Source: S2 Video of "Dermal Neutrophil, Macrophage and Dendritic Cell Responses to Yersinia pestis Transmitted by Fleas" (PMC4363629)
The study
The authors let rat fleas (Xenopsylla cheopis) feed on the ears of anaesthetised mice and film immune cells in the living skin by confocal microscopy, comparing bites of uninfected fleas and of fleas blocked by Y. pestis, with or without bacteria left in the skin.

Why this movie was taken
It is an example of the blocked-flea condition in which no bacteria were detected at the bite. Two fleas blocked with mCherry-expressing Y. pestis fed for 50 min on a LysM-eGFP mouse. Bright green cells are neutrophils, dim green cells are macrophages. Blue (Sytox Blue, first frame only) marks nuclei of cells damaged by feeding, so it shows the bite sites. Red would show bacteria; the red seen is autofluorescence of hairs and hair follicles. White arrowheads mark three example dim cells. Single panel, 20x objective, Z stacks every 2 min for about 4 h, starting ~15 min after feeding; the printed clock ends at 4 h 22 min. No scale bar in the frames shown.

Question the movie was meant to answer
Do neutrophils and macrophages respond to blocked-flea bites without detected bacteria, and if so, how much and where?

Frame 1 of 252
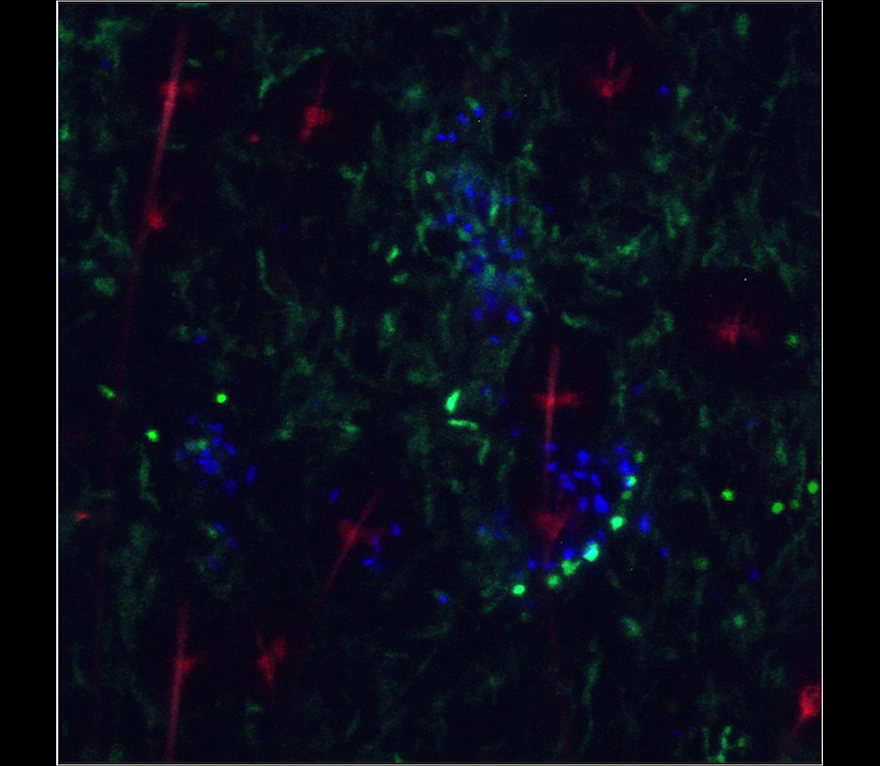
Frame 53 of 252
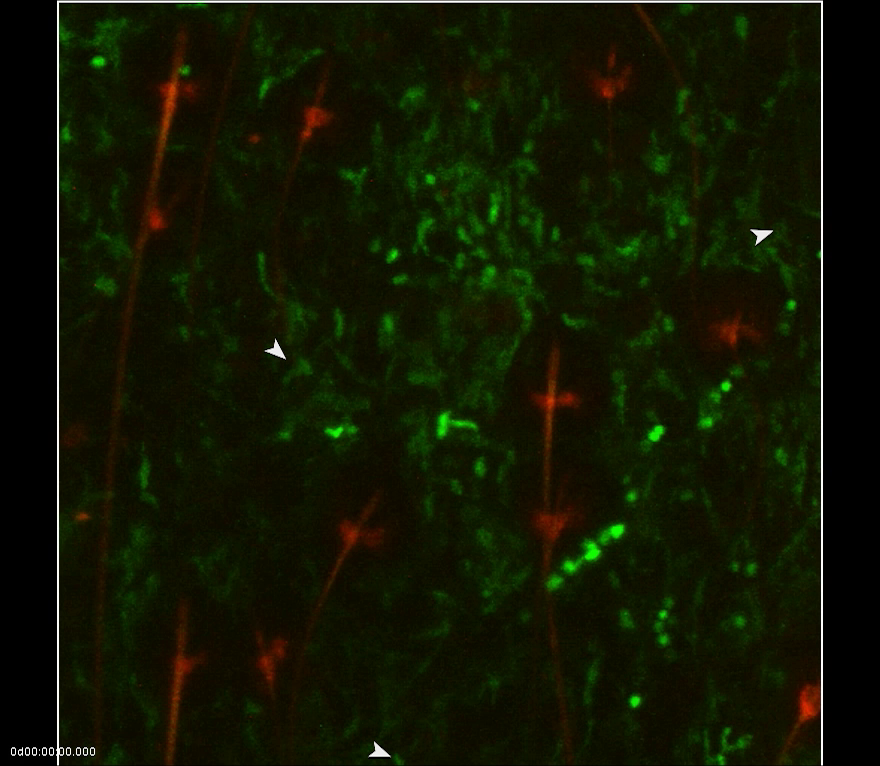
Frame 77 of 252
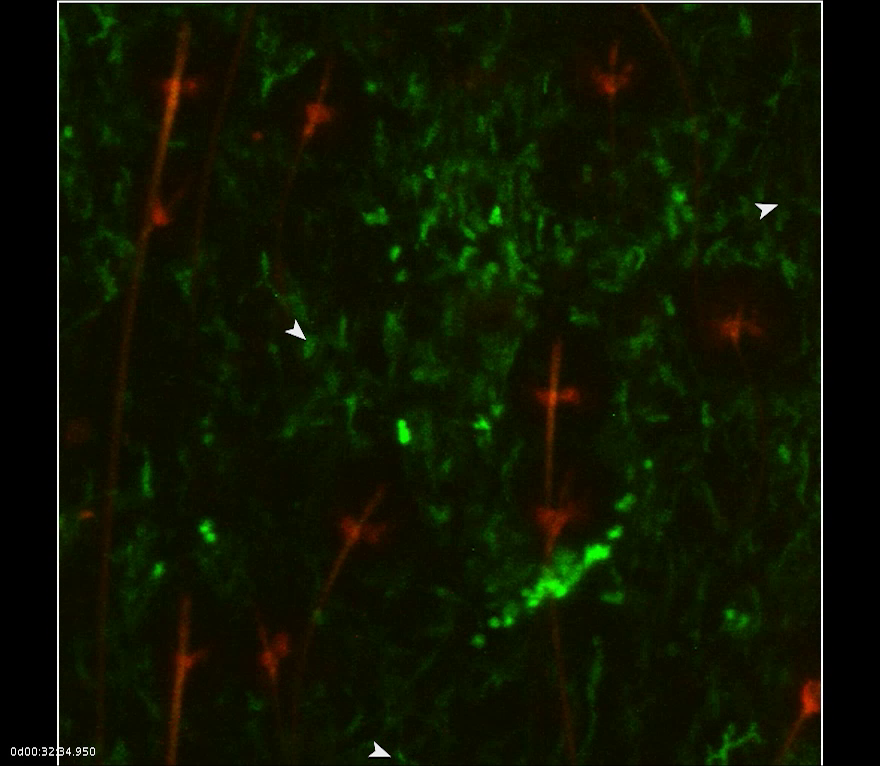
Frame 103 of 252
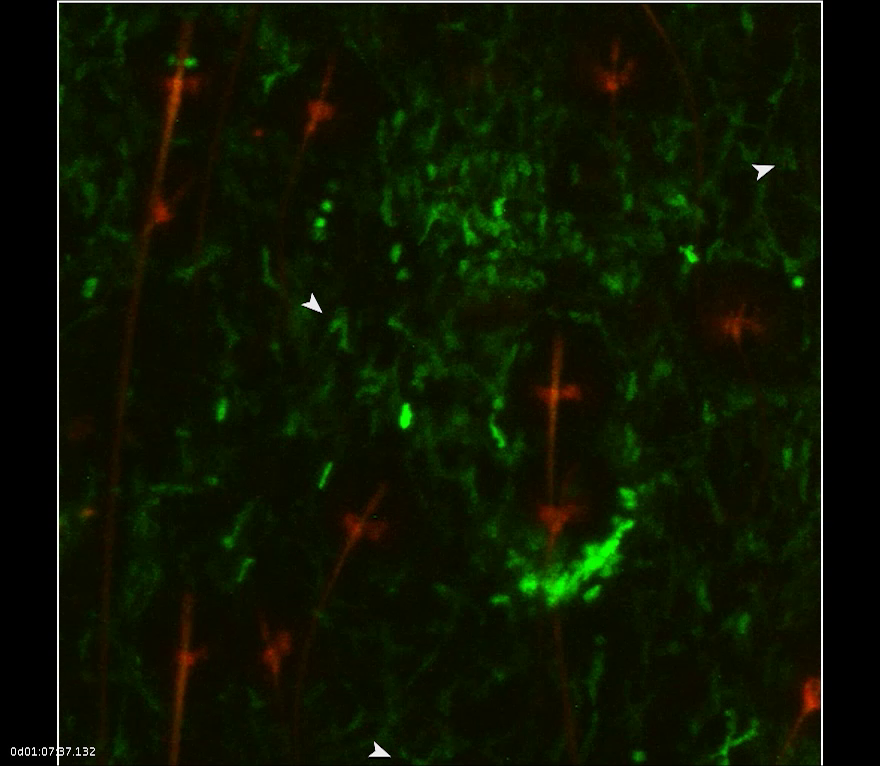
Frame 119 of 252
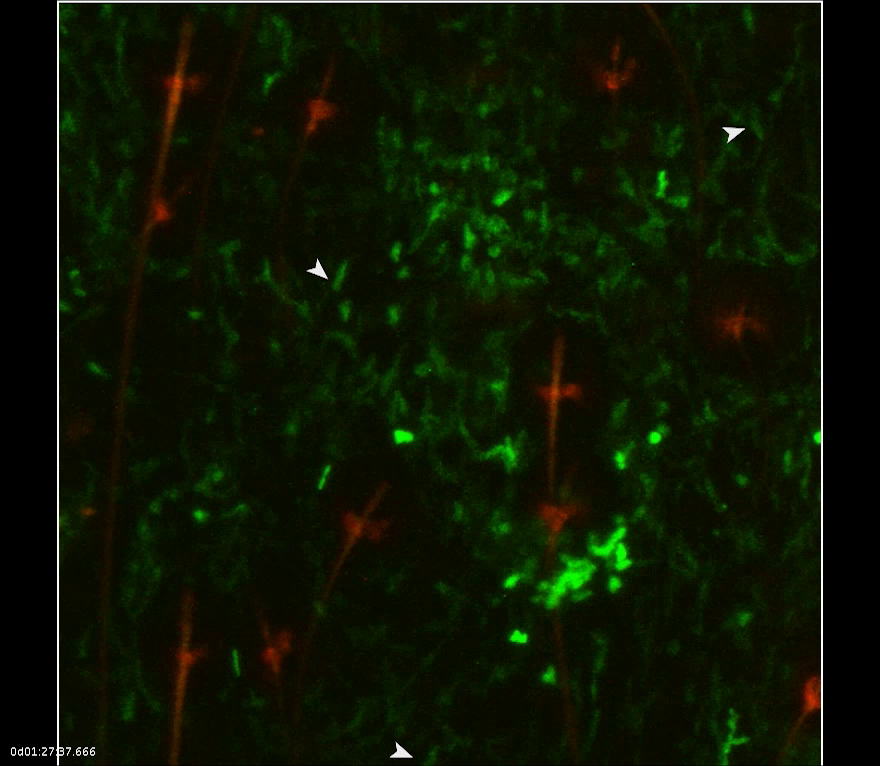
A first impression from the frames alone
The macrophage-rich damaged site recruits few neutrophils, while a macrophage-empty site builds the lasting focus. Frames: dim cells are dense among the Sytox Blue nuclei at the largest bite and nearly absent from the damaged areas at the follicle and smaller bites. Bright neutrophils collect at the follicle bite from the first scan, while the largest site holds few until about 195 min. Established: in other tissues, resident macrophages can cover small lesions and so limit neutrophil swarming. Inference: macrophage cover at the largest bite may hide its damage signals. The smaller bite is a partial counter-example, since it lacks macrophages yet draws few neutrophils early, though it has fewer dead nuclei. Vessel injury or saliva placement could also explain the pattern.

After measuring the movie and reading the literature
Neutrophils line a probable vessel; macrophage shielding unsupported
In this one movie of flea bites, neutrophils first gathered in a single file, probably in a small blood vessel at the edge of one damaged spot, while a macrophage-rich spot filled later; across 18 damaged spots in five movies, more macrophages did not go with fewer neutrophils.

The contrast the first reader saw is real in this one movie. The largest damaged site is packed with dim macrophages, 80-87% cover against a field median of 21%, and holds few neutrophils early; the follicle bite carries a bright focus throughout. But cover at the follicle bite is ordinary, 21-31%, and its focus sits largely on the rim of the damage rather than in an emptied centre.

The macrophage explanation was tested and not supported. Over 18 damaged sites in five movies, macrophage cover shows no inverse relation with neutrophil area at any of three times (rho 0.01, 0.36, 0.07). Sites are few and share fields, and only one has very dense cover, so a modest shielding effect could be missed. No depletion was done. At the large site itself, neutrophils enter later while cover stays at 74-84%.

What is seen instead is a shape. At the first scan six bright objects lie in a curved file along the follicle bite, and rounded cells in file lead to them from the upper right. I infer a small vessel. This movie has no vascular dye, so that is untested. Passing cells near the follicle site are numerous but within chance placement (89th percentile), and the large site has an ordinary number, 8 against a random median of 9. So I cannot say that the large site lies unusually far from vessels.

The large site appears to fill from the follicle side. A kymograph shows bright cells advancing from about 110 min to its lower edge by about 145 min, and through it by 200-230 min. Individual cells were not tracked across the whole path.

The uninfected-flea movie S1 has dye. Two of three sites with retained dye recruit late and none of three without it do, but six sites are too few (p 0.11). Neutrophil area there lies near dye far more than shifted maps predict (86% against 4%), mostly because of one site. One dye site stayed empty, and in the main movie the small bite, among passing cells, gathered few. Vessel proximity is therefore not enough; injury, saliva, unseen bacteria and depth in flattened stacks remain open.

The source paper reports unequal recruitment between bites in one field and no apparent relation to Sytox amount; Fig 3A shows this arc without comment, and Fig 2 scores only whole videos. Sand fly work describes neutrophils swarming at a presumed vascular wound. This is at most a new case of a known kind, in one movie.

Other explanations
Macrophage cover hides damage signals (about 8%). For: 1 dense site with few early neutrophils. Against: no inverse relation in 18 sites; the small S2 site and 4 of 6 S1 sites have low-to-moderate cover yet stay empty for hours or throughout; dim cover at the large site stays 0.74-0.84 while neutrophils enter. A modest effect could be missed: sites are few, share fields, and only site 1 of main is above 0.7. Untested: depletion.
Saliva or undetected bacteria at the follicle site (about 17%). For: blocked fleas reprobe and can regurgitate; site 17 of S5, with bacteria, fills heavily (442/1000). Against: no red seen, though sparse bacteria could be missed. Cannot be tested here.
Depth or projection (about 15%). Flattened stacks; dim cells over the large bite may lie at another depth than its dead nuclei. Cannot be tested here.
Amount of damage. Against: the site with most nuclei recruits less than the follicle site early; for: across 18 sites blue area relates weakly to early bright signal (rho 0.48, p 0.04, uncorrected), not to mid or late.

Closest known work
PMC4363629 (source, opened): unequal recruitment between bites in one field; no apparent relation to Sytox amount. Lacks per-site macrophage cover.
PMC7660907 (opened, passages): the nearest. Sand fly bites in mouse skin; neutrophils swarm at the presumed site of vascular damage, and parasites distal to it meet few. Same: focal recruitment tied to a presumed vascular wound. Differs: pool-feeding fly, parasite present. Left as new: only a flea-bite instance with a single-file early focus and a later crawl to a second site, in one movie.
Uderhardt et al. 2019 (macrophage cloaking): seen only as a citation in PMC8648768 (not opened); a guessed id was not available. The cloaking comparison rests on established knowledge.
PMC9672103 (abstract only): extravasation hotspots on inflamed venules near mast cells.

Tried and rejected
Cross-site regression of dim cover on neutrophil area: no relation; the assay does register visible foci (S1 105, S3 629, S5 442 per 1000 px late). Limits: thresholds relative to each field, gain differs between movies, and S3's first cluster lay beside rather than in a Sytox hull.
My earlier claim that passing cells almost never touch the large bite was withdrawn after a random-placement test: its count is ordinary. Early focus pixels lie a median 12 px from later passing cells, against 19 px over the surrounding area, a weak difference.
Automated linking of cells entering the large site gave broken tracks (two have impossible areas), so no individual cell is tracked from focus to large site. First nuclei clustering fragmented sites and was replaced by hand-boxed hulls. S6-S12 not opened.

